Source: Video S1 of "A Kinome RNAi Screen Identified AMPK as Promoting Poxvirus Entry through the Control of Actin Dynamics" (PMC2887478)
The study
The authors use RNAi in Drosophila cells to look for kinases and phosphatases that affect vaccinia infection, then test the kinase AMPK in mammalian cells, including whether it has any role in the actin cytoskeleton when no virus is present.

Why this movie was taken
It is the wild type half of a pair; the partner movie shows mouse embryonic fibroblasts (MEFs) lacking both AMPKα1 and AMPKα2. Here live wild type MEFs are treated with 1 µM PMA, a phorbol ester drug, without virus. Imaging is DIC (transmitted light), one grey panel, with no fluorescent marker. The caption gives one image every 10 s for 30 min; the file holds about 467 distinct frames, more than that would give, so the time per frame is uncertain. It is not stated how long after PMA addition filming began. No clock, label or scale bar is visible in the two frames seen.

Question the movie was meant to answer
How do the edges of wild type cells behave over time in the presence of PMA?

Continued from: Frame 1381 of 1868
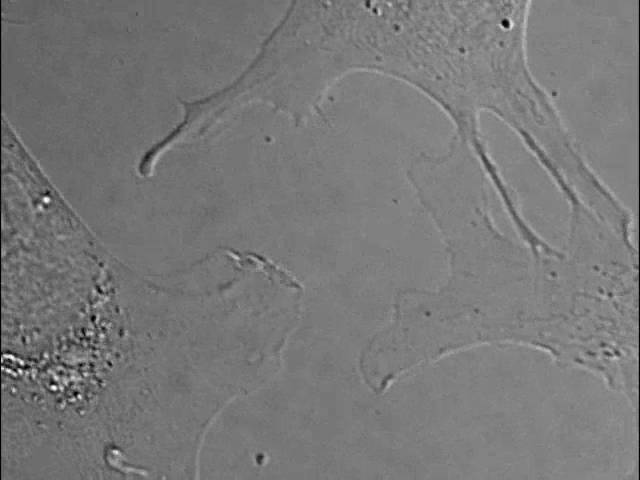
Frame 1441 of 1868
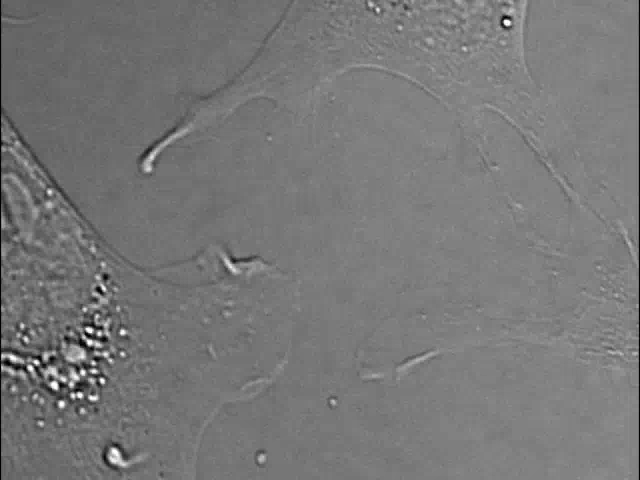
The granular cell is gathering its upper ruffle inward again. The broken fold along the rebuilt arch first joins into one ridge, then shortens from its outer end and kinks into a compact V, while the thin arch beside it stays extended. Rearward flow probably draws in the lifted membrane while the attached sheet holds. A looped fold also appears low on the front, with little advance there. Several tiny oval spots now lie in the lamella behind the V; they could be vesicles, perhaps macropinosomes, but none was seen forming.

On the flat cell, a short fold at the far end of the lower margin fades, then a thick one rises beside the tip. No wave links them, so separate bursts of actin growth are likely.

Focus has moved up into the cell bodies, so the dimmed strands and thin sheets, and the smoothed spike beside the tail, cannot be read as loss. The inner contour still continues the sharp taut side, and the tail tip stays anchored.

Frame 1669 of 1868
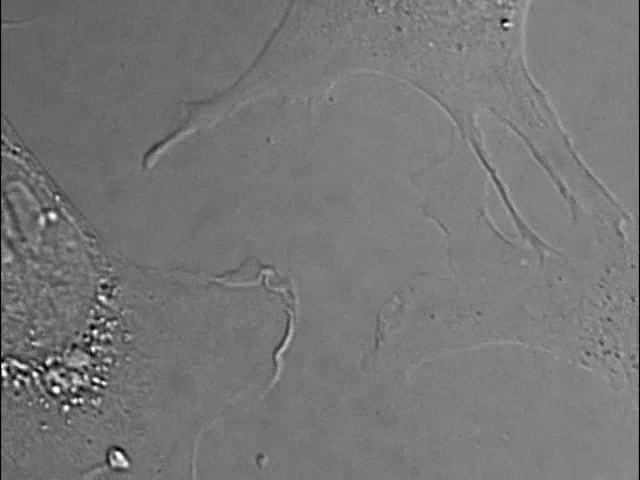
The granular cell completes another fold-and-rebuild cycle, then shifts its ruffling to the front. Its V-shaped fold compacts, breaks up and dwindles to a spot carried toward the cell body, consistent with rearward flow clearing lifted membrane. A loose sheet then regrows toward the outer corner, while the arch behind it sinks almost to the inner contour. Low on the front, a long fold flares up; ruffling then moves along the edge until a kinked ridge joins the corner. The front barely advances, so actin assembly probably again outpaces adhesion. The tiny ovals disappear while the nearby granules stay in similar focus, leaving the macropinosome reading unsupported.

The flat cell's fold splits and gathers into a compact bar at the lower tip, then spreads as a ridge up the side facing the granular cell and thins.

Focus returns toward the thin edges, sharpening the strands between the upper and flat cells: their earlier dimming was optical. The main concave margin and tail tip hold, so ruffling still coexists with local tension.

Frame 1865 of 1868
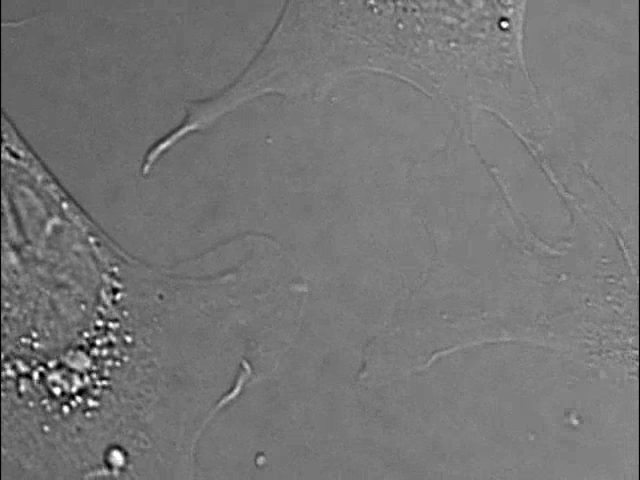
The granular cell ends the film by smoothing its ruffled front into a thin sheet again. Its ridges first join into a long fold down the front. The upper part then disappears as a broad arch spreads beyond the inner contour, and the rest shortens and slides down the edge into one compact bar. The upper fold is gone even when focus returns to the cell bodies, so this loss is real. Branched actin has probably rebuilt an attached sheet there once more while ruffling persists lower down.

The flat cell's fold thickens on its lower lobe, breaks into knots and flattens, leaving an angular tip. The strands fade at the end with focus; the tail tip and main concave margin hold.

Over the movie, these wild type cells thus keep cycling between protrusion, folding and clearing without lasting loss of edge tension. The one steady displacement is the granular cell's taut side, which stays smooth but has crept outward by about a fifth of the lobe's length, with the granules shifting less in the same direction. That cell is therefore slowly spreading or moving that way beneath the faster ruffling. Without an untreated film, PMA cannot be called the cause; the partner movie tests whether AMPK is needed.

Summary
These fibroblasts probably extend thin sheets by Arp2/3-branched actin assembly; where adhesion lags, the sheet lifts into a ruffle and rearward flow draws it inward. Contractile bundles probably keep other edges taut. Times are frame numbers: the whole film is about 30 min by the caption, or about 78 min if its roughly 467 images are 10 s apart.

Early on (1–333), the granular cell's lobe mostly spreads smoothly and the upper cell's outer sheet spreads, then draws in, while ruffles come and go on the flat cell and beside the upper cell's tail. By 465 the granular cell also ruffles, and by 641 its front draws back. It then rebuilds its upper sheet (761), loses and regrows it (997), folds and rebuilds it again (1381), and ends with a broad, thin arch and one compact fold lower down (1865). The flat cell repeatedly rounds, folds and flattens its lower tip. The main concave margin and the tail's tip hold their places throughout. The granular cell's taut side stays smooth but creeps outward by about a fifth of the lobe's length, so that cell spreads or moves slowly.

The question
In PMA, wild type edges stay dynamic: sheets protrude, fold into ruffles, draw inward and regrow, on all three cells but out of step. Frame 465 shows the granular cell's ruffled leading edge, 641 its retraction, 761 and 1381 renewed protrusion, and 1021 folds on all three cells at once. Frame 1865 shows ruffling continuing beside smooth, tensed edges.

The movie answers clearly how these few cells behave, but only partly how wild type cells respond. It has no untreated period and an unknown PMA start, focus shifts hide thin sheets, and uncertain timing prevents firm rates. In the partner movie, cells lacking AMPK show no comparable ruffles; one draws in its margin and rounds up, leaving thin retraction fibres, so its edges are not simply at rest. The pair fits a need for AMPK, but one field each cannot prove it, nor that PMA causes the ruffling here.

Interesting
1. The granular cell repeatedly rebuilds its sheet beyond the same inner contour, which continues the taut side (997, 1021, 1865), while that side itself advances slowly. An actin bundle there may limit retraction and serve as a base for regrowth. Confidence: moderate for the pattern, low for the mechanism. Test: image F-actin and myosin II live, then cut the contour with a laser or inhibit myosin.

2. Beside the upper cell's tail, a ruffling sheet subsides into a concave edge ending in a spike (1381), still present at 1865. A protrusive edge may become contractile where one adhesion holds. Confidence: moderate for the change of shape, low for the cause. Test: follow paxillin, myosin II and a Rac activity sensor at this edge.

3. Most ruffles collapse without leaving a vesicle, but two curl into small dark-centred rings on the granular cell: one forms soon after 641 and lasts past 761 until focus is lost, and another forms and fades between 1145 and 1381. They may be macropinosomes; in other mouse embryonic fibroblasts, most ruffles dissolve and some close (PMC4689489). Confidence: moderate that rings form, low that they seal. Test: measure fluorescent dextran uptake with and without PMA, alongside a membrane marker.

